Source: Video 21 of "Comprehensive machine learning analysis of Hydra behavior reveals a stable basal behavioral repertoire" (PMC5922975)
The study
The authors film Hydra polyps, extract motion and shape features from 5 s video windows, and sort the windows into behaviours, either with classifiers trained on human labels or with an unsupervised two-dimensional map (t-SNE) that places similar windows close together.

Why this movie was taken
One Hydra polyp (AEP strain, Hydra vulgaris) was imaged for 3 days and nights, 12 h light/12 h dark, between glass coverslips 100 µm apart, to look for behaviours missing from the human labels. The map was cut into regions; this movie collects example clips from one region. The layout is a grid of 42 clips (7 columns by 6 rows) played together; the clips appear to be separate time windows from that recording. Images are greyscale, with a bright animal on a dark background and no stated fluorescent marker; brightness differs between clips. The printed clock runs from 0.0 to 4.8 s over 25 frames (0.2 s apart). No scale bar.

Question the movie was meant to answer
What movement, if any, do the clips grouped in this region share, and which part of the body is involved?

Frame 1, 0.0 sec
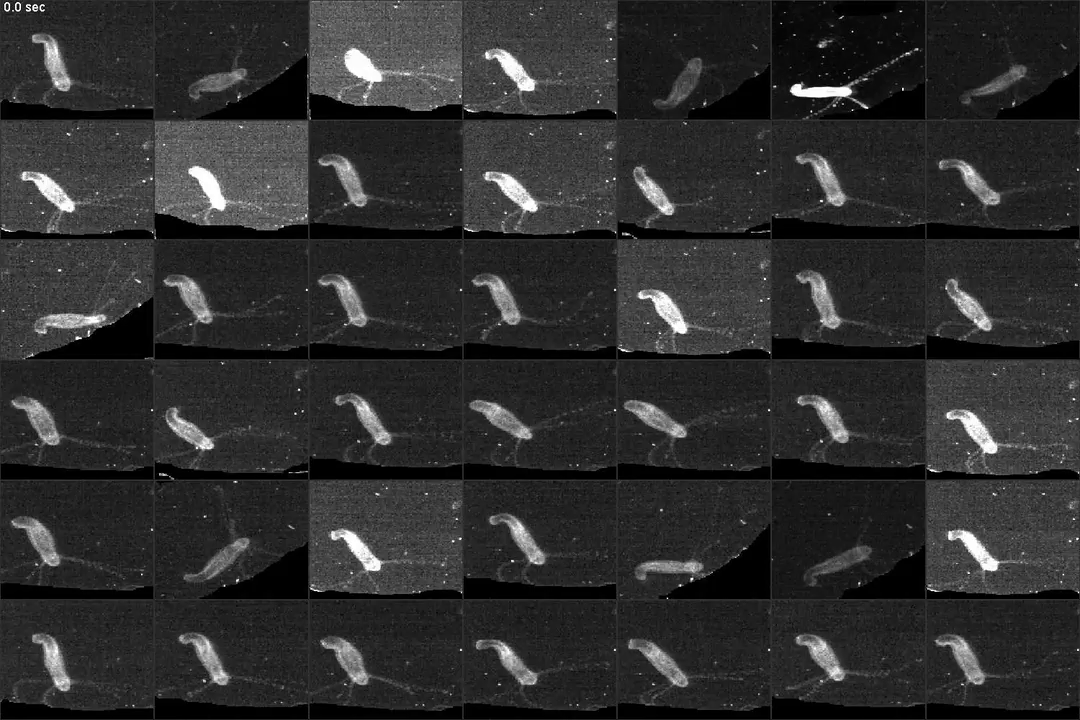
A Hydra polyp is a two-layered tube around a gut cavity, with a mouth-bearing cone (the hypostome) ringed by tentacles at one end and a narrow peduncle ending in an adhesive foot at the other. Both layers are made of muscular epithelial cells. From other work, ectodermal fibres run along the body and shorten it, while endodermal fibres run around it and narrow it. Nerve nets, which include separate circuits for different contractions, coordinate them against the fluid-filled cavity.

The experiment asks whether windows from three days of recording, grouped by shape and motion alone, share an action that human labels missed, and whether the head, column, foot or tentacles perform it.

At the start, the polyp is moderately extended in most clips. Its tentacles trail thinly from one end, marking the head, while the opposite peduncle bends into a hook. It is not balled up as after a full contraction burst, though the column looks shorter and stouter in a few overexposed clips. Orientation repeats across many clips, which suggests the foot stayed attached for long periods, with a few clips from another posture. That similarity could itself help group them; one frame cannot show a shared movement.

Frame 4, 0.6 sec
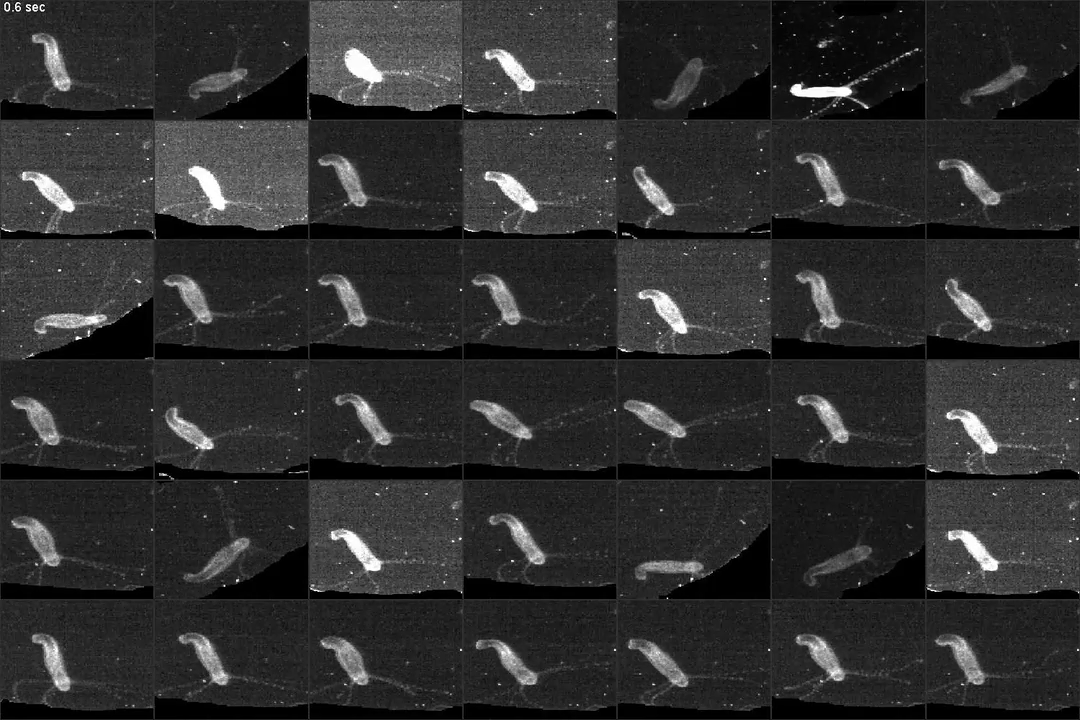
The polyp keeps its column and hooked peduncle almost unchanged over these 0.6 s, while its tentacles are already moving in some clips. In one clip a tentacle tip swings by about 5% of body length, in another a looped side tentacle moves inward, and in an overexposed clip with the other orientation a lower tentacle starts to arch. Debris beside the animals stays put, so the tentacles are moving within a steady view. Tentacles have their own ectodermal nerve net (PMC10942621), so they can probably bend without recruiting the column.

Column length stays within about 1% of its starting value, so no contraction pulse, which in other Hydra recordings shortens the whole column quickly, has begun. The muscle layers are probably holding near-steady tone against the gut fluid. No consistent change in the mouth cone is clear yet, and saturation would hide one in the brightest clips.

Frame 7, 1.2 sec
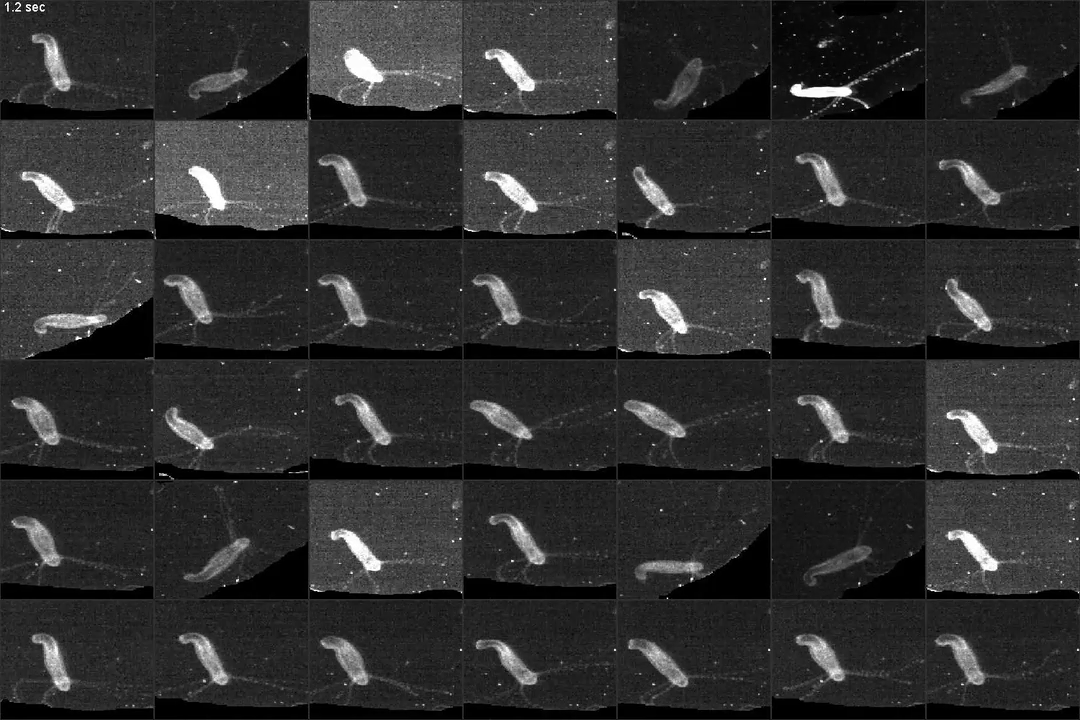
The polyp's tentacles keep drifting in several clips, and a few columns start to change length very slightly. The swinging tentacle tip has now covered about a tenth of body length. In the stout, overexposed clip the column has lengthened by about 2 to 3%, perhaps re-extending after an earlier contraction that the clip does not show. Two other columns are about 1.5% longer, and three are about 1% shorter, close to the limit of what can be measured.

The peduncle and foot stay in place, and nothing resembles a fast contraction pulse. Because some columns lengthen while others shorten, a common column movement is already unlikely. Slow shifts in the balance between longitudinal ectodermal and circular endodermal fibres, working against the gut fluid, would fit changes this small. The mouth cone does not yet show a clear change of shape, so the head remains a candidate rather than a finding.

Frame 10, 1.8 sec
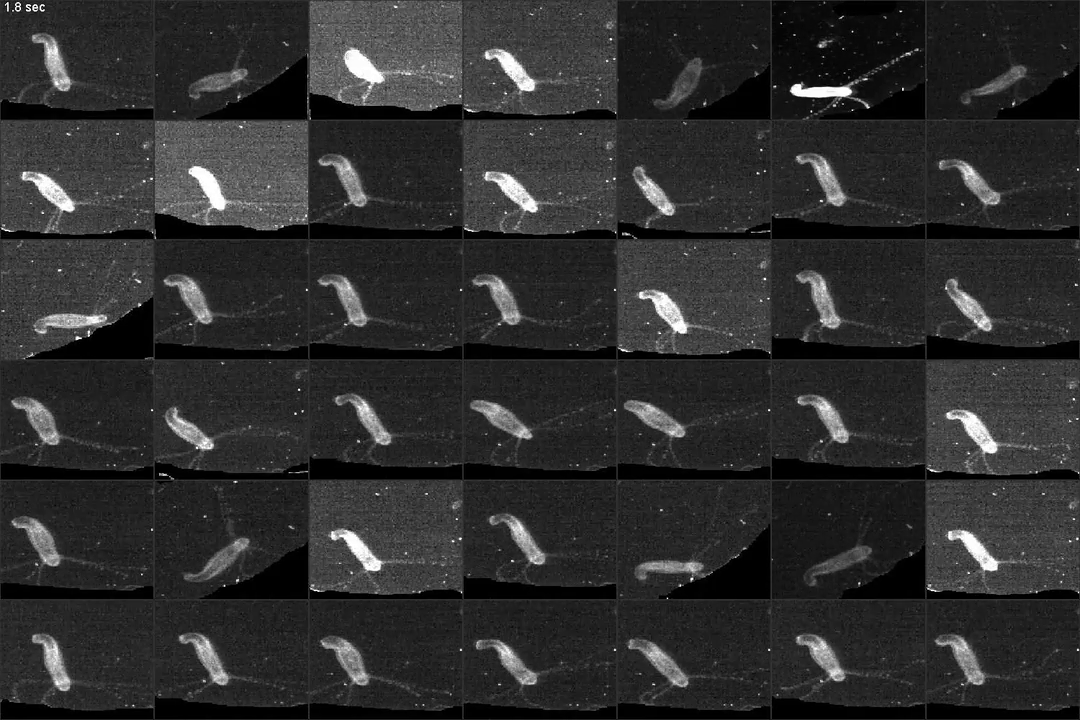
The polyp's slow movements build up by 1.8 s, and the head now changes shape in at least one clip. There the mouth cone narrows while the column behind it keeps its width, so the change is local to the head. Local muscle tightening around the cone could cause this, although the head tilting out of the plane could look similar.

The stout column in the overexposed clip is now about 4% longer, and four other columns are 1.5 to 2% shorter. One swinging tentacle tip has covered about a sixth of body length, while the looped side tentacle in another clip comes to rest after moving about a tenth of body length. The foot holds and the peduncle keeps its hook throughout. These are gentle, clip-specific movements of tentacles, head and column rather than one whole-body action, and many clips still show nothing measurable.

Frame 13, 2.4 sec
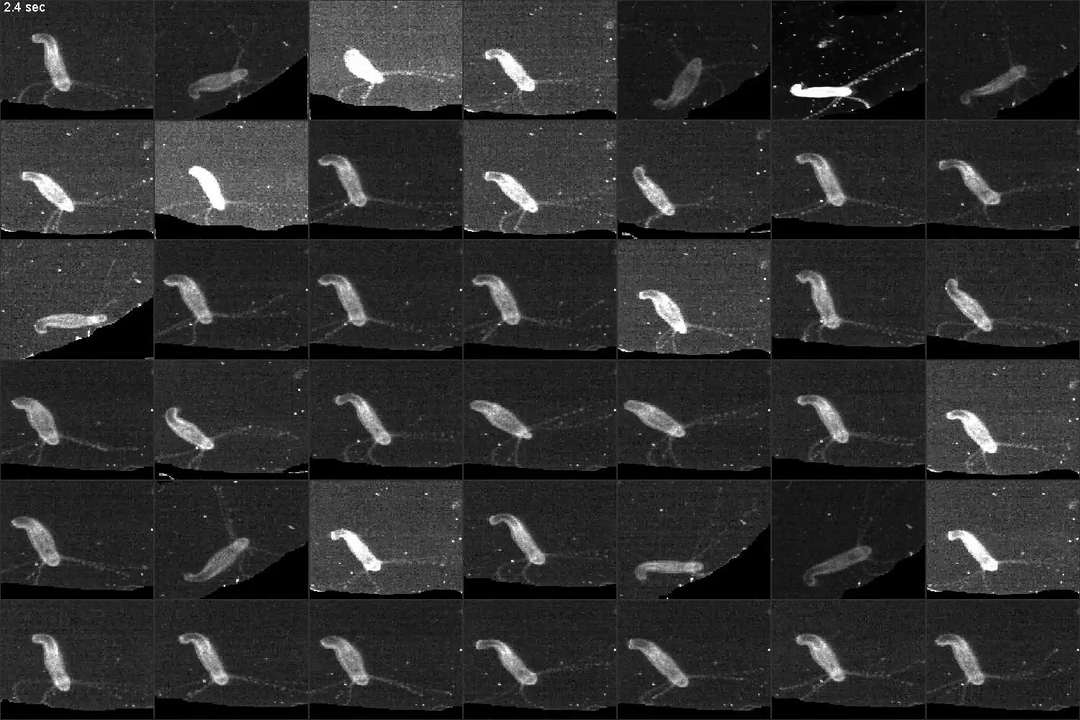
The polyp begins new head-end movements in two clips. In one, still until about 1.8 s, the tentacles on both sides start to swing together, the head broadens and the column starts to shorten, by about 1 to 2%. The tentacle bases sit just behind the mouth cone, so a change in the head would carry them along. In another clip only one lower tentacle sets off, with the head and column nearly steady, so tentacles can also move alone.

Meanwhile the mouth cone that was narrowing tapers further, its column now nearly 3% shorter and slightly wider just behind the head. That pairing fits weak longitudinal shortening that pushes gut fluid sideways. The stout overexposed column goes the other way, about 6% longer than at the start and slimmer. The animal is therefore not shortening or lengthening in common across clips, and what recurs in the moving clips is gentle activity at the head end.

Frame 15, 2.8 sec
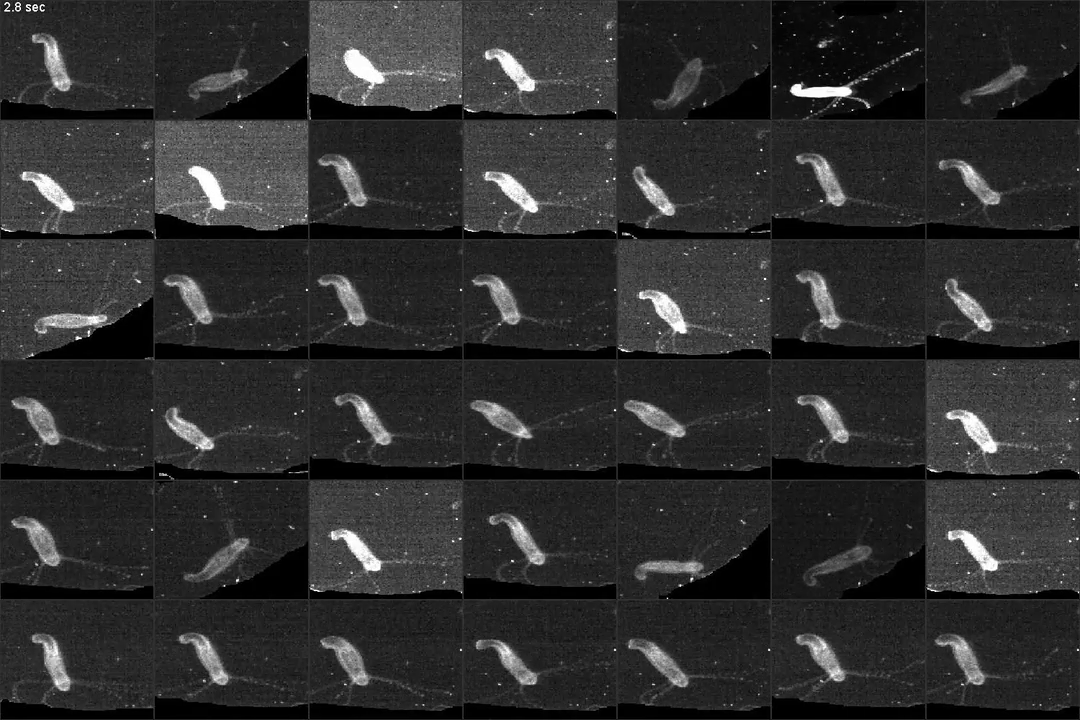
The polyp carries on the movements already under way between 2.4 and 2.8 s. The tapering mouth cone is now about a fifth narrower than at the start. In the clip whose tentacles began swinging on both sides, the head broadens and starts to shift sideways. One head is therefore narrowing while another widens, so the head is active in both but not in the same way.

The column changes remain small: a few are 2 to 3% shorter than at the start, several about 2% longer, and the stout overexposed one about 7% longer. In the overexposed clip with the other orientation, the lower tentacle has bent into a clear arch, which is a change in its course rather than in image clarity. The foot stays fixed. Slow muscle activity near the head, with weak changes in column tone, explains these clips better than complete rest, but many other clips still show no measurable action.

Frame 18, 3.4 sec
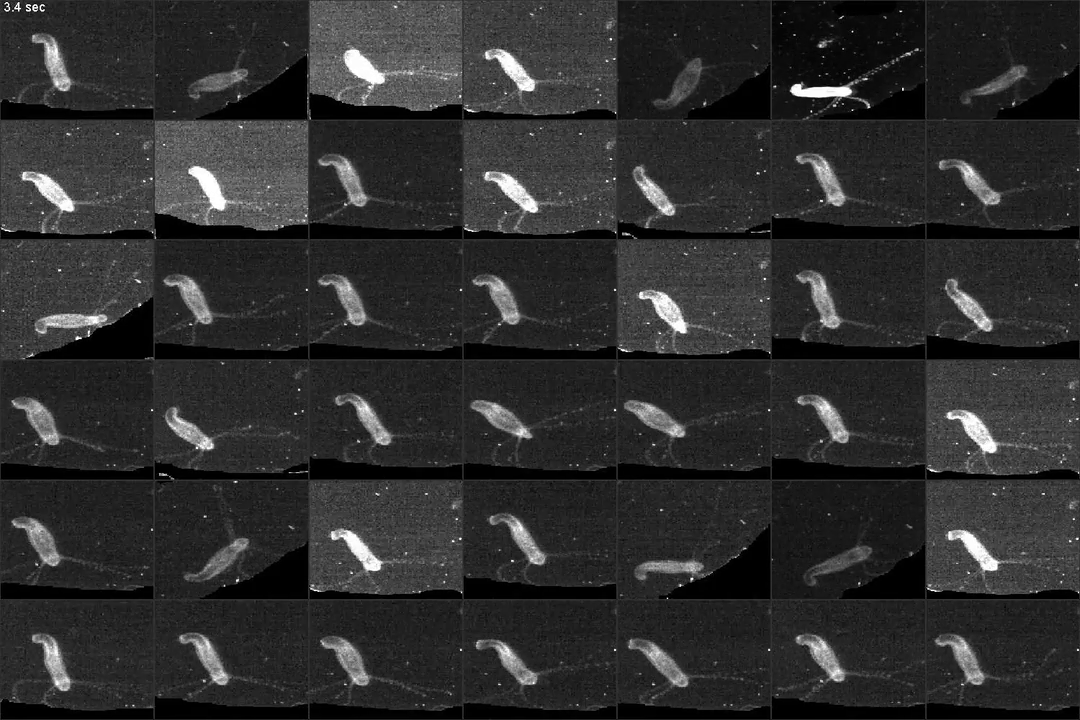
The polyp starts another tentacle movement in a clip that had been nearly still: from about 3.0 s one side tentacle swings away while the column keeps its length. In the clip with tentacles swinging on both sides, the head keeps broadening and shifting, and the column is about 3% shorter than at the start. The narrowing mouth cone in a third clip has lost about a quarter of its starting width.

These different starting times argue against an external jolt or one shared trigger at the start of each window. The clips come from separate moments, so each movement probably follows the animal's own spontaneous activity at that time. Another column that had shortened by almost 3% stops shortening, so these small shortenings can level off without becoming a contraction burst. The peduncle and foot stay in place, and there is no strong squeeze of the column of the kind expected if gut contents were being forced out.

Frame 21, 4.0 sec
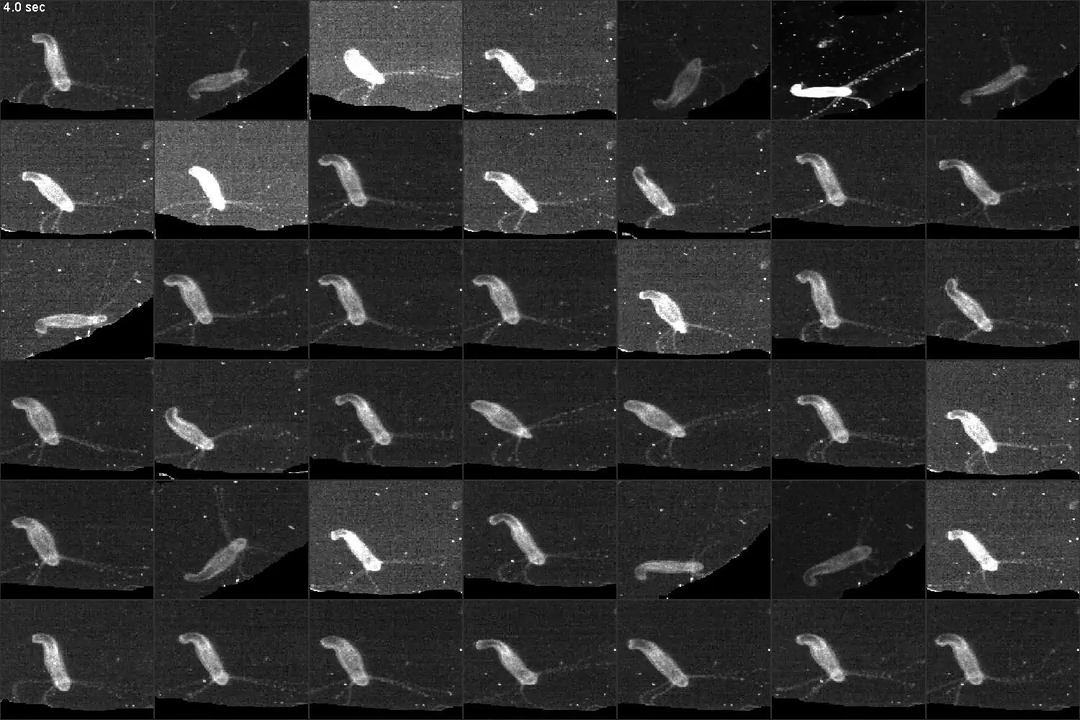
The polyp makes one of its clearest movements in a clip with the other orientation: from about 3.4 s the tentacles nearest the mouth sweep back toward the foot by about a tenth of body length, the head widens, and the column reaches about 5% shorter than at the start. The tentacles, head and upper column act together there, as expected if longitudinal fibres near the tentacle bases tighten.

Other clips keep their own course. The side tentacle that began to swing near 3.0 s moves on, one head has broadened by roughly a third since the start, and the narrowing mouth cone tapers a little more. The stout overexposed column is now about 10% longer, while one mildly shortened column is lengthening again. The arch in the lower tentacle of the saturated clip deepens, so this is real tentacle bending. Big column actions are still absent, and activity is strongest at the head end.

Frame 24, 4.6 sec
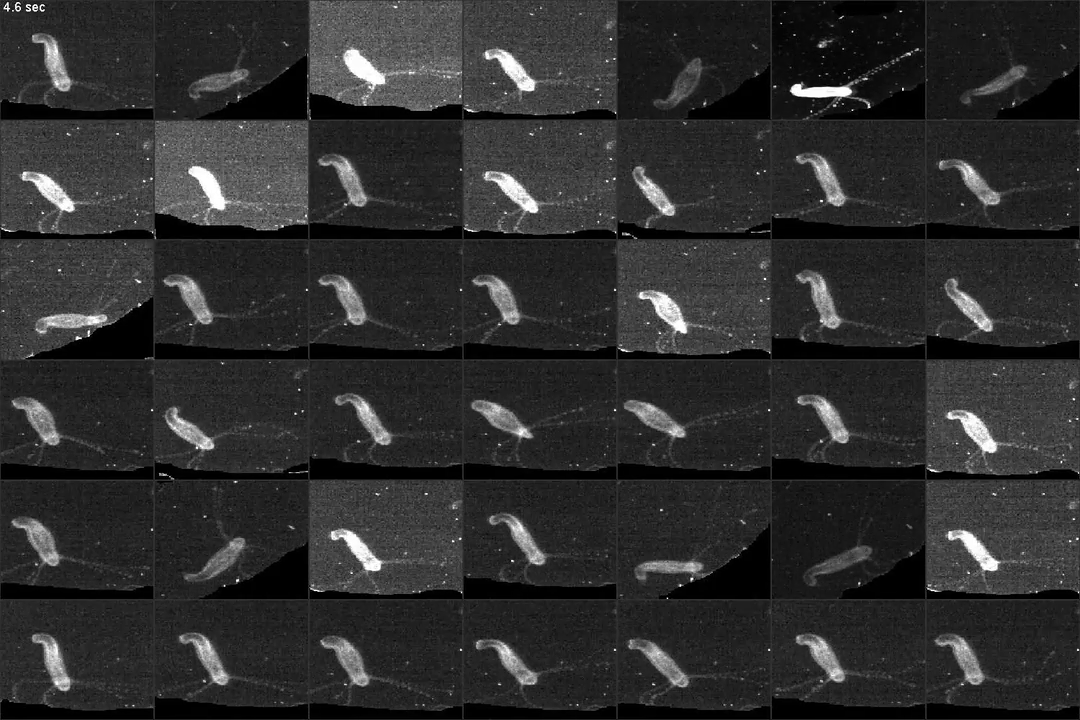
The polyp now shows a small head turn in two clips. In the clip with the other orientation, the mouth end draws back and shifts to one side while the tentacles keep sweeping, and the column is about 6 to 7% shorter than at the start. In the clip whose side tentacle began moving near 3.0 s, the head shifts slightly sideways with little change in column length. From other work, nerve cells at the base of the tentacles become active with nodding of the head (PMC10942621), so they are a plausible source, but nothing here reports nerve activity.

The narrowing mouth cone ends up about 30% slimmer than at the start, while its column has stopped shortening at about 4%. The stout overexposed column has lengthened by almost 12%. Each animal keeps its foot and peduncle in place. Head reshaping or turning therefore does occur, with amplitudes that vary from clear to undetectable between clips.

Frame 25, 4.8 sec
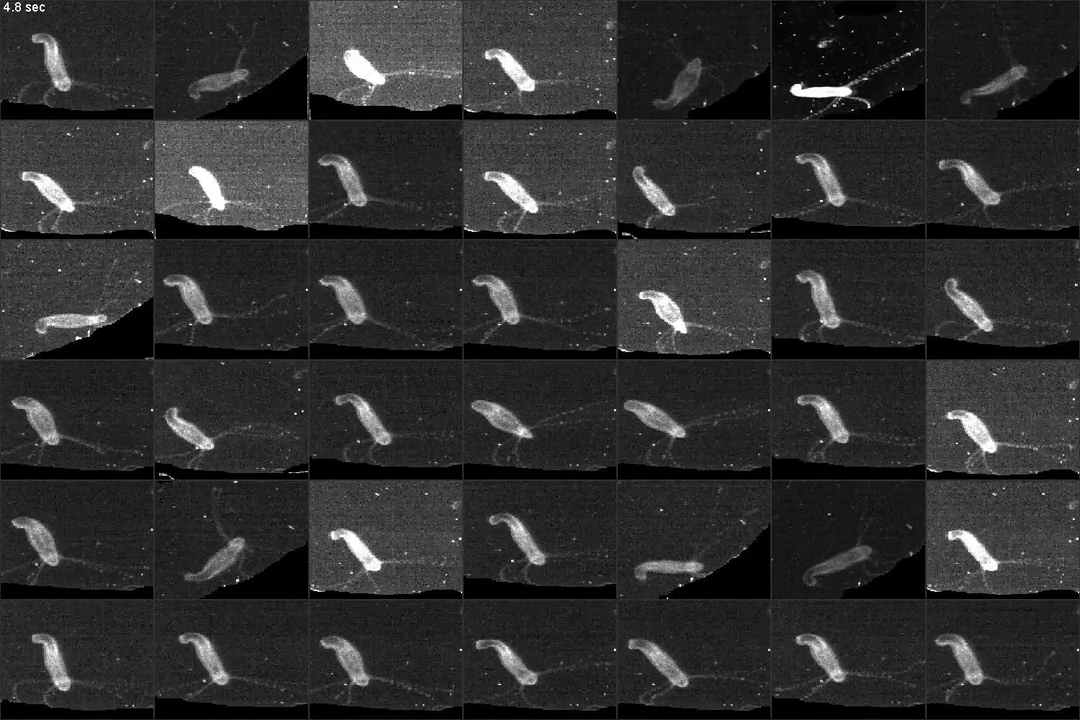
The polyp adds little in the last 0.2 s, which is too short for movements this slow to show clearly. It does not return to its starting state in the active clips: two columns end nearly 7% shorter, the stout overexposed one ends about 12% longer, and several tentacles lie well away from where they began. One tentacle tip has travelled about a third of body length over the window. Many other clips end in almost the posture they began with.

The foot stayed in place throughout and no contraction burst or somersault developed, so these were gentle movements around a held posture. The recurring bend in the peduncle is probably set by where the foot is attached and by confinement between the coverslips. Among clips bright enough to see but not saturated, the head usually changes more than the middle of the column. That points to the head end as the shared site, although the type and size of movement differ between clips.

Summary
The polyp is a two-layered muscular tube. From other work, ectodermal fibres run along it and endodermal fibres run around it (PMC7452734), working against gut fluid under nerve-net control. From 0.0 to 4.8 s the foot and hooked peduncle stay in place and no contraction burst or somersault occurs, but the animal is not still. Tentacles drift, swing or arch in well over half of the clips. In several clips the head narrows, broadens or shifts sideways. Column length changes by 1 to 7% in about 18 clips, half shortening and half lengthening, and one stout, overexposed column lengthens by about 12%, perhaps recovering from an earlier contraction. The remaining columns hold their length to within about 1%.

The movements start at different times: from the outset in some clips, near 1.8 s in two, near 3.0 s in another and near 3.4 s in another. They therefore look spontaneous rather than driven by a common trigger.

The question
The movie points to the head end, but only partly identifies the movement. In 28 of 32 unsaturated clips the head changes more than the middle of the column, and in about half of those 32 it changes well beyond what the study's own silent-behaviour clips show. The clearest cases are a mouth cone that narrows by about 30% while the column just behind keeps almost the same width, a head that broadens by roughly a quarter to a third as the tentacles swing, and a mouth end that draws back and turns after 3.4 s. Small movements of the hypostome and tentacle bases are the best candidate for the shared action. Two limits remain. Because the foot is fixed, slight shortening or lengthening of the column also carries the head, so some head change is not local. In many clips the head shows little or nothing measurable, and shared posture may contribute to the grouping. Mouth opening is not shown.

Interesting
1. Tentacles can move while the column holds its length: one side tentacle swings by about 0.2 of body length after 3.0 s, and another tentacle arches from 0.0 to 4.6 s. Debris nearby stays put, though it may be stuck to the glass, so drifting water is not excluded. Tentacles contain ectodermal but no endodermal nerve cells (PMC10942621), so separate tentacle control is plausible. Calcium imaging of tentacle and column neurons together, with free tracer beads for flow, would test it.

2. Head movement comes with opposite column changes: one head narrows as its column shortens by about 4%, others shift slightly as their columns lengthen by 2 to 3%. Head muscle may act separately from the column, or the head may tilt out of the plane. Nerve cells at the tentacle bases are active with nodding of the head (PMC10942621), so imaging them with side views of the mouth cone would separate these.

3. Long tentacles look beaded, and in two clips the beads persist and travel with the moving tentacle, so they are part of it rather than noise. They are probably clusters of battery cells, the tentacle ectodermal cells that hold nematocytes (PMC10942621). Higher magnification with a nematocyst stain would show whether they match.

